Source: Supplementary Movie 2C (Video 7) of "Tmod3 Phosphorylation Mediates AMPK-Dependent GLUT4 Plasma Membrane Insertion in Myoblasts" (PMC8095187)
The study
The authors use cultured L6 rat myoblasts to study Tmod3, a protein that caps actin filaments, and whether it has a part in how cells respond to AMPK, an energy-sensing kinase that can be activated with the drug AICAR. They deplete Tmod3 and put back normal or mutant versions.

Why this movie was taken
It is the basal, no-AICAR control for cells depleted of their own Tmod3 and re-expressing Tmod3-S25A, in which serine 25 is changed to alanine so that this site cannot be phosphorylated. Cells were serum-starved for 2 h. The single greyscale channel is Lifeact-tdTomato, which labels filamentous actin. It is imaged by TIRF microscopy, which shows only about the lowest 200 nm of the cell, next to the coverslip. One frame every 15 s for 30 min (121 frames); no clock is printed. Scale bar 10 µm. The white square marks a representative region used for intensity measurement. The printed label is "S25A-Control".

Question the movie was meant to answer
What do filamentous actin and its signal near the coverslip do over 30 min in these cells without AICAR?

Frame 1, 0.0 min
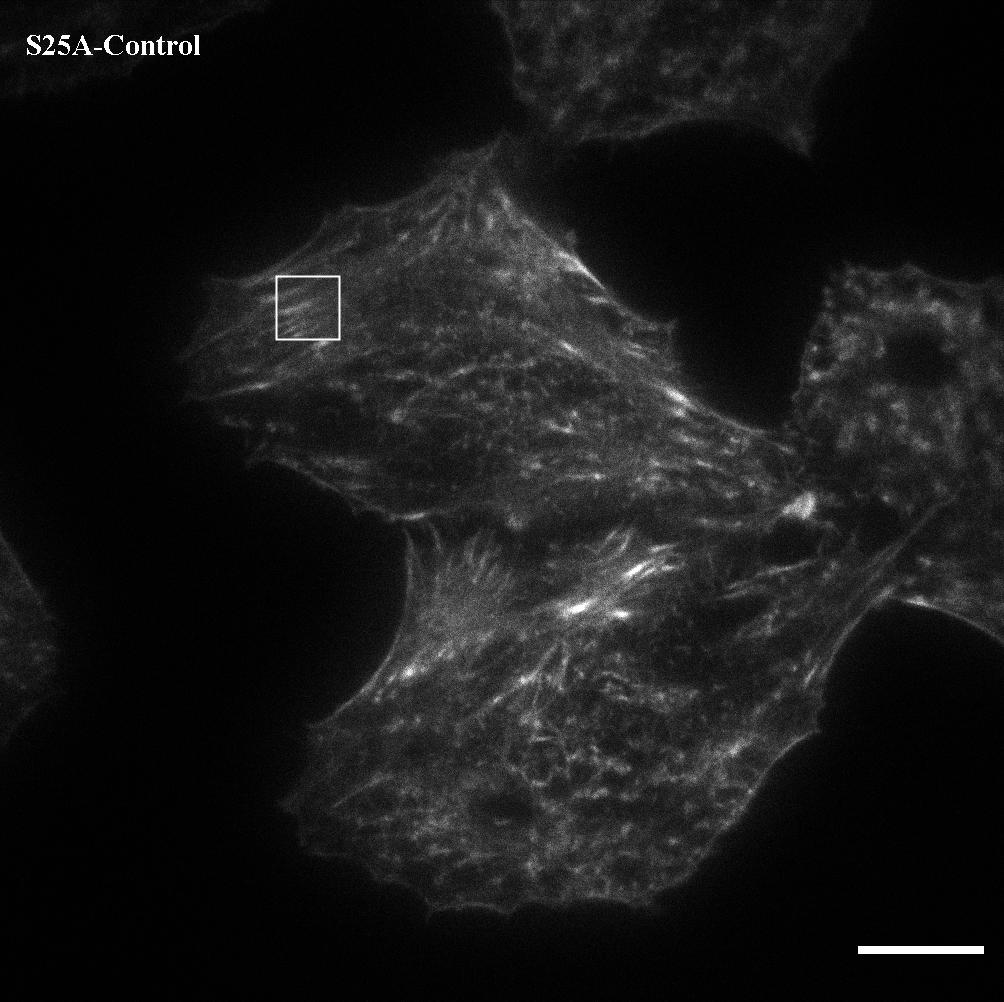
These myoblasts hold themselves to the coverslip with a thin ventral actin cortex and with contractile bundles that end at adhesions. Filaments in both normally turn over by growth at barbed ends and loss at pointed ends. Tropomodulins such as Tmod3 cap the pointed ends, most tightly where tropomyosin coats the filament, and so slow that loss. Here the only Tmod3 meant to be present cannot be phosphorylated at serine 25, and without AICAR the movie asks how much the actin near the membrane drifts on its own, the baseline for judging any AMPK effect.

At the start the two central cells are well spread and adherent. Lifeact marks short, tapered bundles near their margins and where they meet, probably stress-fibre ends at focal adhesions, and the measured region sits on one such group. Concave edges lined by thin actin cables between pointed corners suggest tension held between adhesion sites. Beneath the cell bodies the actin is instead a fine mesh with puncta, and the lower cell also has small ring-like or looped structures of uncertain identity. No broad, actin-rich lamellipodium stands out, which fits serum starvation, though one frame cannot show whether edges are moving. Lifeact brightness here reflects both filament amount and closeness to the glass.

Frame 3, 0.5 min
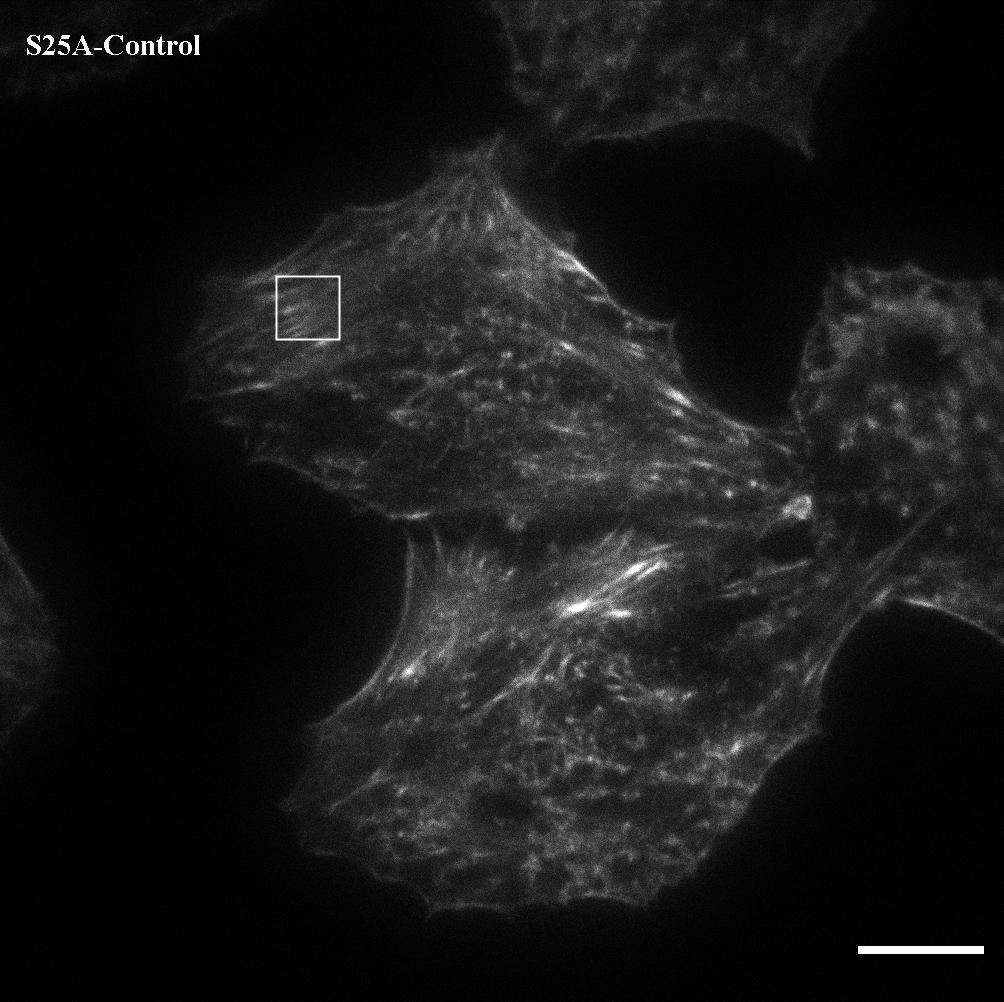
The myoblasts are running two actin populations at different speeds: the adhesion-linked bundles hold while the cortical mesh between them rearranges within half a minute. The brightest bundles where the two central cells meet, and those along the upper cell's concave flank, keep their positions and orientation, as expected of filaments crosslinked and held under tension. Beneath the lower cell, by contrast, a forked set of strands loses its side branches while the long strand stays, and the nearby loops and puncta change shape. A few compact puncta also become distinct at the upper cell's tapered end.

Such fast remodelling probably reflects local assembly, severing and myosin-driven pulling, although strands lifting out of the thin TIRF layer would look the same. Cell outlines barely move, so this is internal turnover without net spreading or retraction. The measured bundles persist, with no clear intensity trend yet. Basal actin is therefore dynamic without AICAR, but this movie alone cannot assign that to the S25A mutation.

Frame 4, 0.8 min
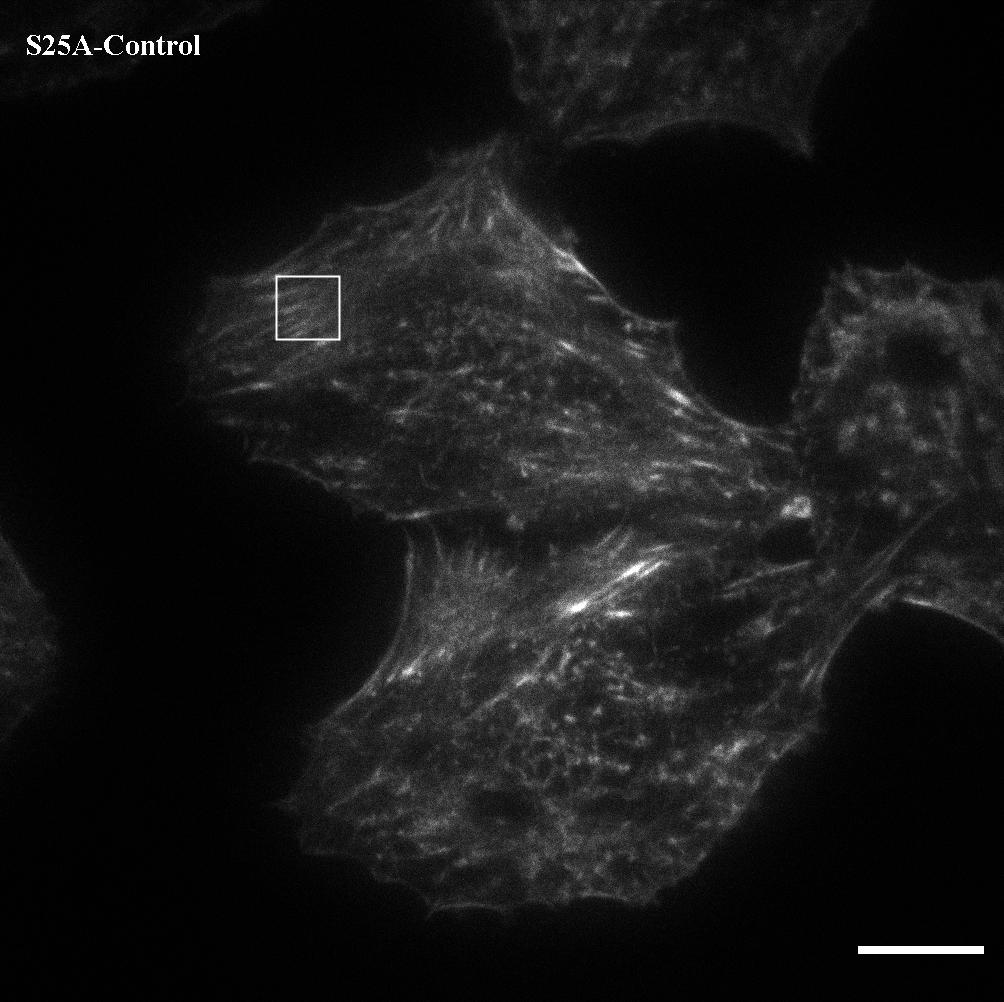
The myoblasts keep rebuilding their ventral cortex within 15 s, while the adhesion-linked bundles stay anchored. Beneath the lower cell, curved filaments beside the long strand give way to short pieces and dots, new bright puncta appear just below them, and the neighbouring fine loops rearrange into more open, polygon-like outlines. At the upper cell's tapered end, the compact puncta noted earlier have mostly faded and short streaks are now seen nearby, so those puncta were short-lived.

Small Arp2/3-built actin patches, some perhaps at endocytic sites, could turn over this fast, as could mesh pulled into foci by myosin. Membrane moving vertically through the TIRF layer could also contribute, and Lifeact alone cannot separate these.

The thick bundles between the two cells and the long strand hold their place, probably because crosslinking and tropomyosin slow their disassembly. The measured bundles persist without a clear net gain or loss, and the cell margins barely move, so local remodelling is not yet changing overall spreading.

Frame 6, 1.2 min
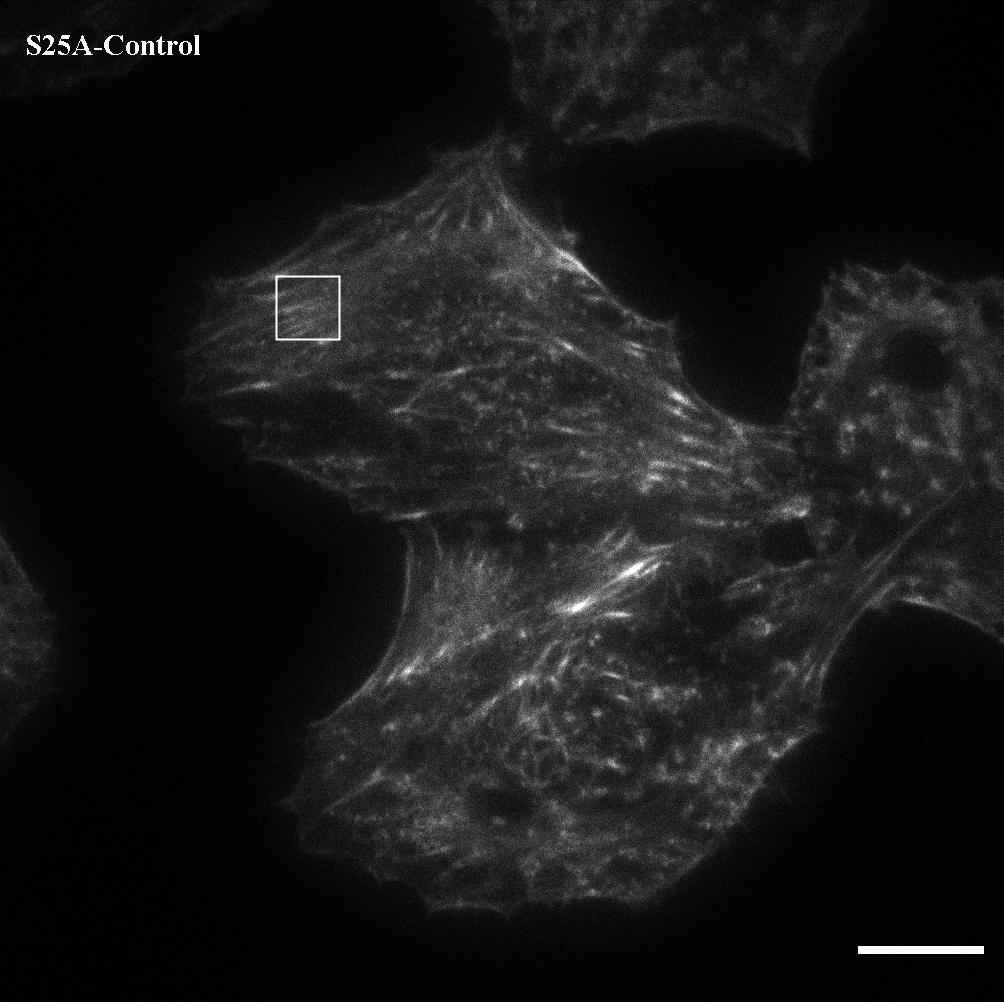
The myoblasts are now remodelling actin at the contact between cells as well as beneath their bodies. A compact, ring-like patch where the upper cell meets its neighbour holds for about 15 s, then dims by about a quarter and elongates by 1.2 min, still in place. It may be an actin coat on a ruffle or vesicle that is loosening, though partly lifting out of the TIRF layer would look the same.

Other actin becomes more ordered. In the upper cell, thin strands converging in a V sharpen out of the punctate mesh. In the lower cell, short parallel strands become clearer beside the long strand, while the loops below it reshape into a rosette. Myosin pulling and crosslinking probably align existing filaments, since this is fast for building new stress fibres, but local assembly could contribute.

The brightest bundles, the measured region and the cell outlines stay nearly constant, so local loss and gain show no clear net trend yet.

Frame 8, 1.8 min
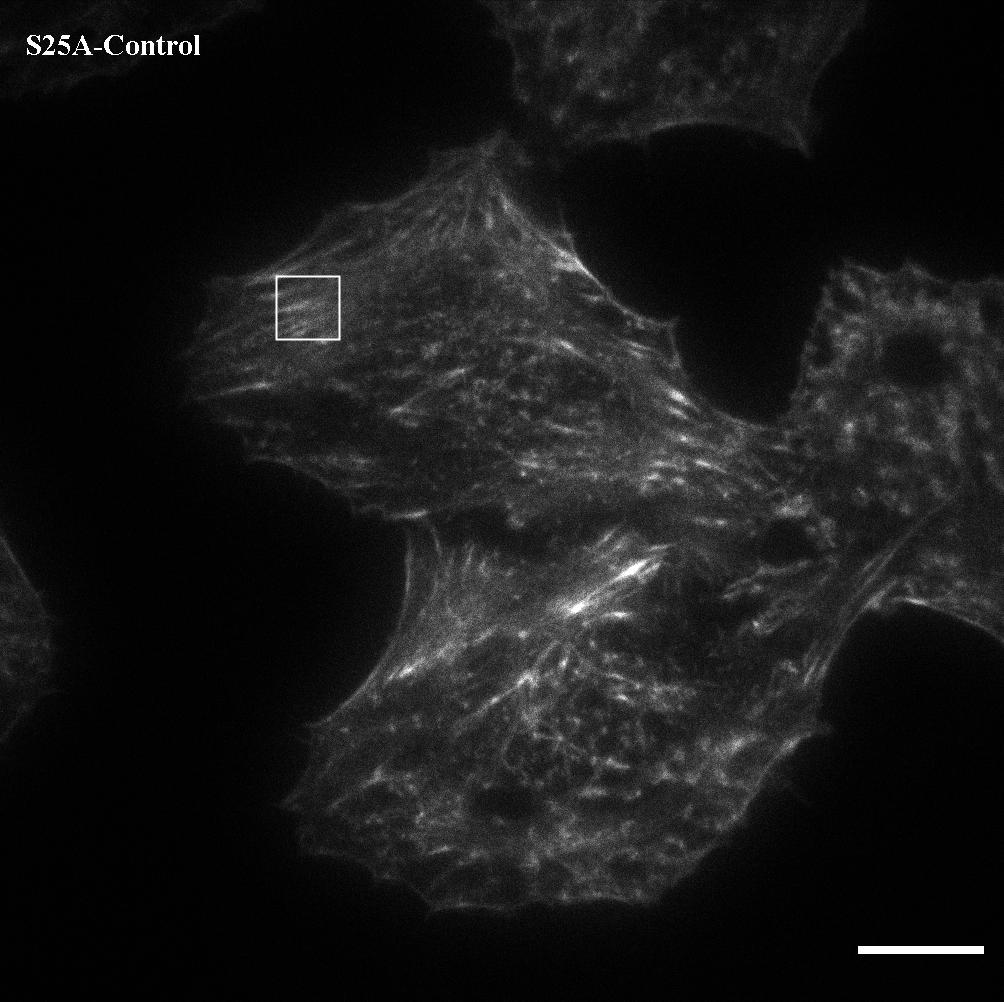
The myoblasts are opening compact actin structures into longer, strand-like ones while their anchored bundles hold. On the lower cell's side facing the neighbour, a small ring-like patch loosens by 1.5 min and by 1.8 min is replaced by narrow, elongated loops. The rosette beneath the cell body likewise gives way to fine, crossing filaments. Branched actin being severed and pulled into line by myosin could do this, but folded membrane flattening onto the glass would also look like this.

The ordering is not one-way. The V in the upper cell loses part of its longer arm, and the short parallel strands beside the lower cell's long strand thin out. Just inside that cell's concave edge, a curved cable lengthens parallel to the margin, probably as tension gathers cortical filaments.

The patch at the upper cell's contact keeps dimming slightly and spreads out by 1.8 min. The lower cell also holds a faint, thin process beyond its slanting free margin, probably an early protrusion. The measured bundles and overall spreading show no clear trend.

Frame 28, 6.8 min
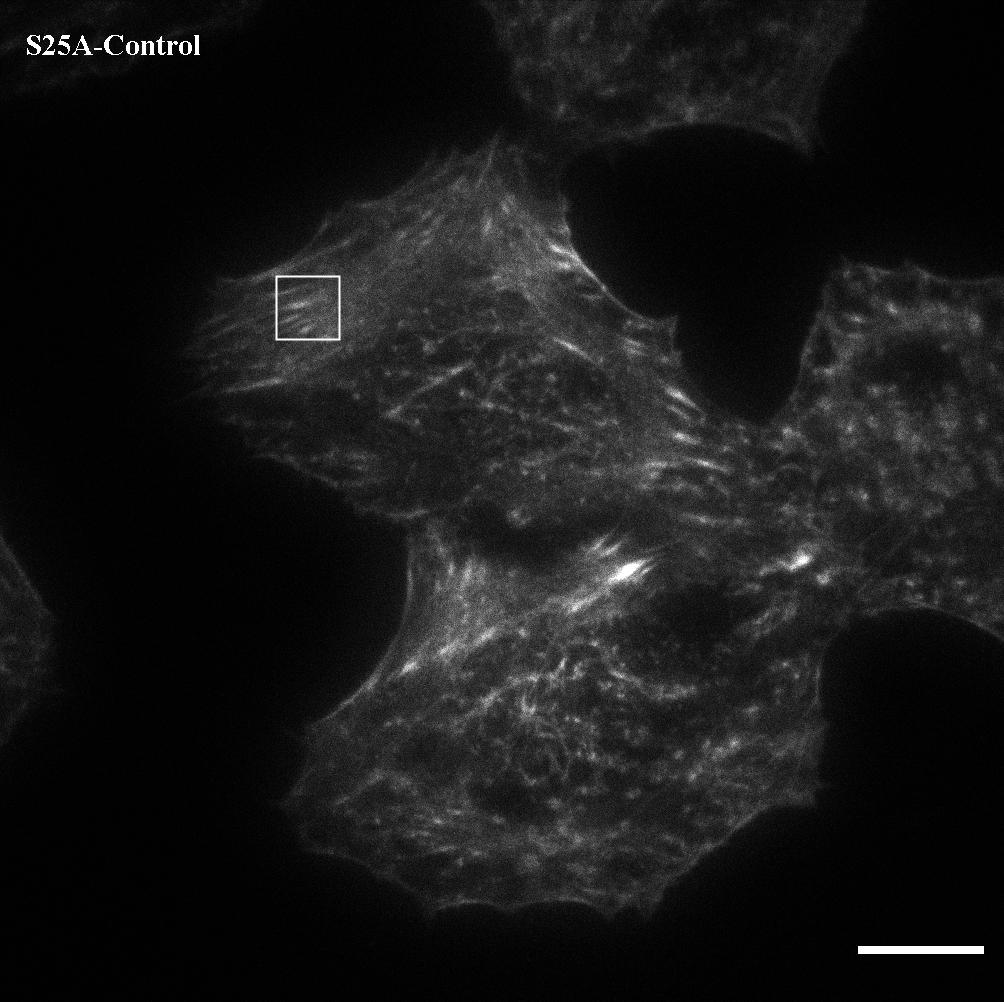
The lower myoblast is now changing shape as well as turning over its actin. From its slanting free margin facing the right-hand neighbour, a thin process widens into a faint sheet by about 3 min, and the bay above it fills by 5.0 min, an advance of roughly 4 µm that then mostly holds. The oblique cables that ran toward that neighbour still span the gap during this advance and weaken mainly after about 5 min, leaving a smooth, rounded gap. Loss of these cables therefore did not start the protrusion; branched assembly at the edge is the likelier driver.

The cells also seal their shared corner. An actin-poor gap of about 8 µm² where the three cells meet fills completely by 6.8 min. Next to it, the ring-like patch fades by 5 min while a compact, bright bundle gathers steadily and peaks near 6.8 min, perhaps a new adhesion or junction anchor.

The long strand I called anchored has dissolved by 5.0 min, then a curved strand reappears nearby by 6.2 min. The brightest bundle also survives unevenly, fading at its inner end while its outer tip strengthens, so even contractile actin turns over in minutes. The measured bundles persist without a clear intensity trend.

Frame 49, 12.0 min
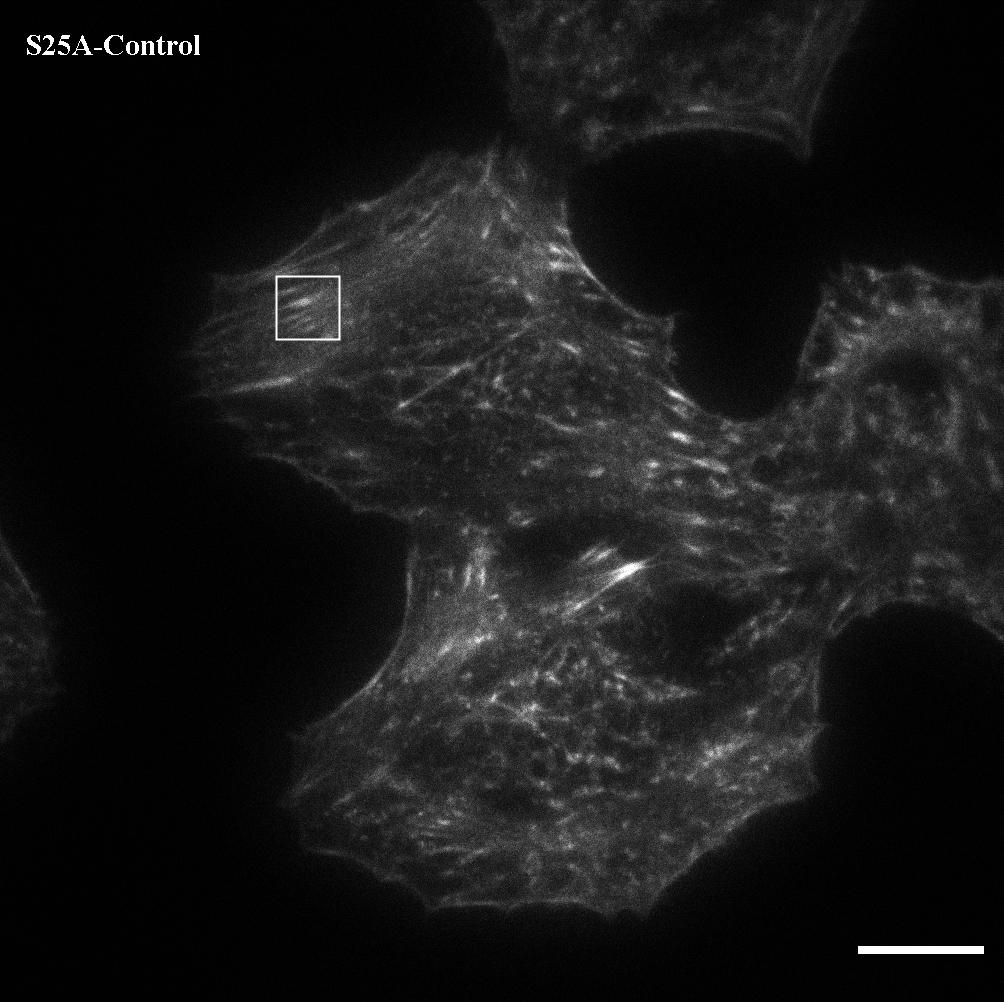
The myoblasts are redistributing contractile actin among adhesion sites while keeping nearly the same spread shape. The compact bundle I suggested might be a new anchor at the right-hand contact is gone by about 8 min, so it was transient. Meanwhile, the lower cell has developed short parallel bars in its neck, aimed at the upper cell and still present at 12.0 min, probably newly reinforced adhesion ends. Its brightest bundle keeps its outer tip, which is strongest near 8 min, but becomes slimmer, and the band behind it loses continuity by 11.8 min, consistent with filament loss away from the adhesion.

Beneath that cell, strands radiate from a node that persists from 10.5 to 12.0 min, perhaps where filaments are nucleated or where myosin gathers them. In the upper cell, a short strand has become a longer, straighter one, while the strand crossing its direction has faded. Assembly, alignment or movement into the TIRF layer could each contribute. The measured region dims by about 15% around 8-10 min and largely recovers by 12.0 min while its bundles stay in place, a reversible exchange rather than a lasting loss.

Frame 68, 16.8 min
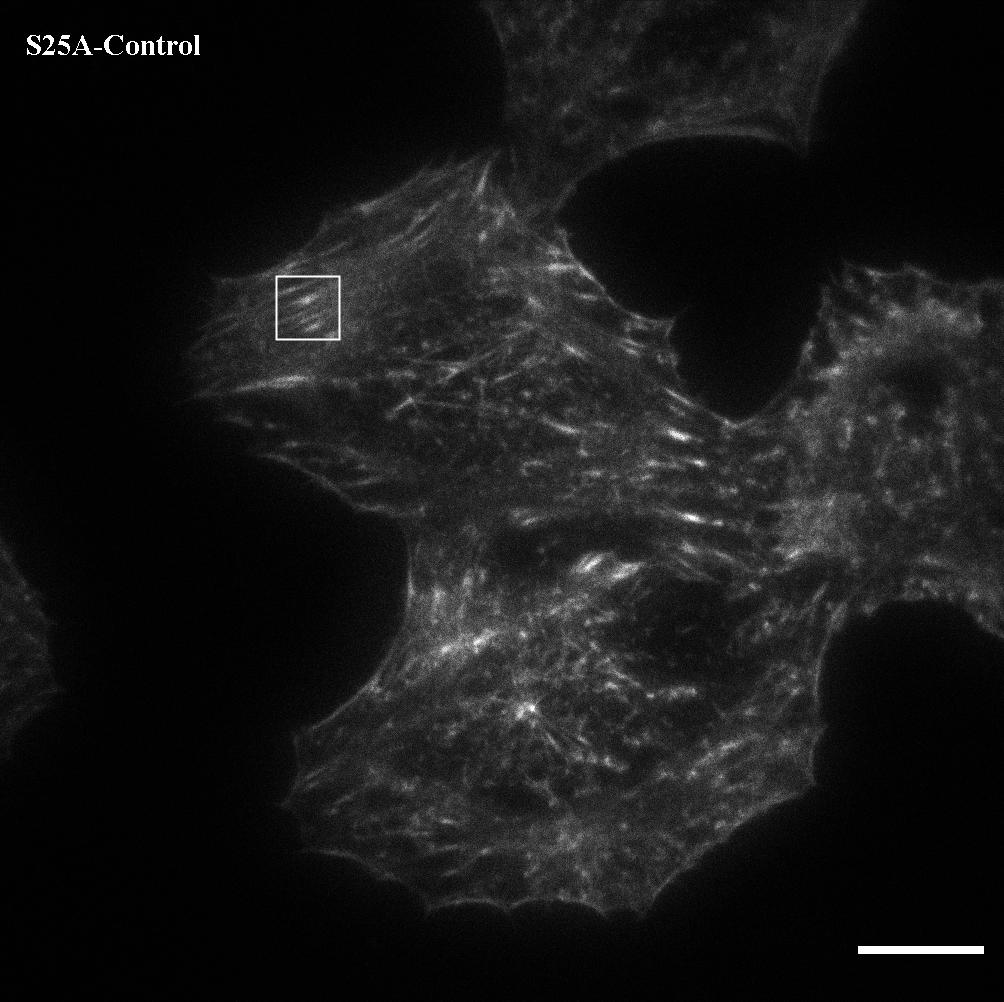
The lower myoblast is gathering cortical actin into an aster while its older tension-bearing bundles weaken. The node beneath it loses definition within the mesh around 15.0 min, then sharpens from about 16.0 min into a bright focus with short radiating strands. Local nucleation at the focus could do this within a minute: similar cortical asters in spreading HeLa cells depend mainly on Arp2/3 rather than on myosin (PMC5316839). Myosin gathering or approach to the glass remains possible here.

The previously strong outer tip of that cell's brightest bundle has dimmed, leaving a shorter adjacent bundle comparably bright. Its neck bars break into puncta by 15.0 min and only partly re-form, so what I called newly reinforced adhesion ends were not stable.

In contrast, the upper cell strengthens a bundle facing its right-hand neighbour, and a diffuse actin patch builds just beyond it, perhaps a local protrusion or flattening cortex. Toward the top neighbour, the two cells' margins join in a continuous arc from about 15 min as the corner between them fills. The upper cell's long straight strand breaks into differently angled pieces. The measured bundles exchange prominence without a clear net trend, and spreading is largely preserved.

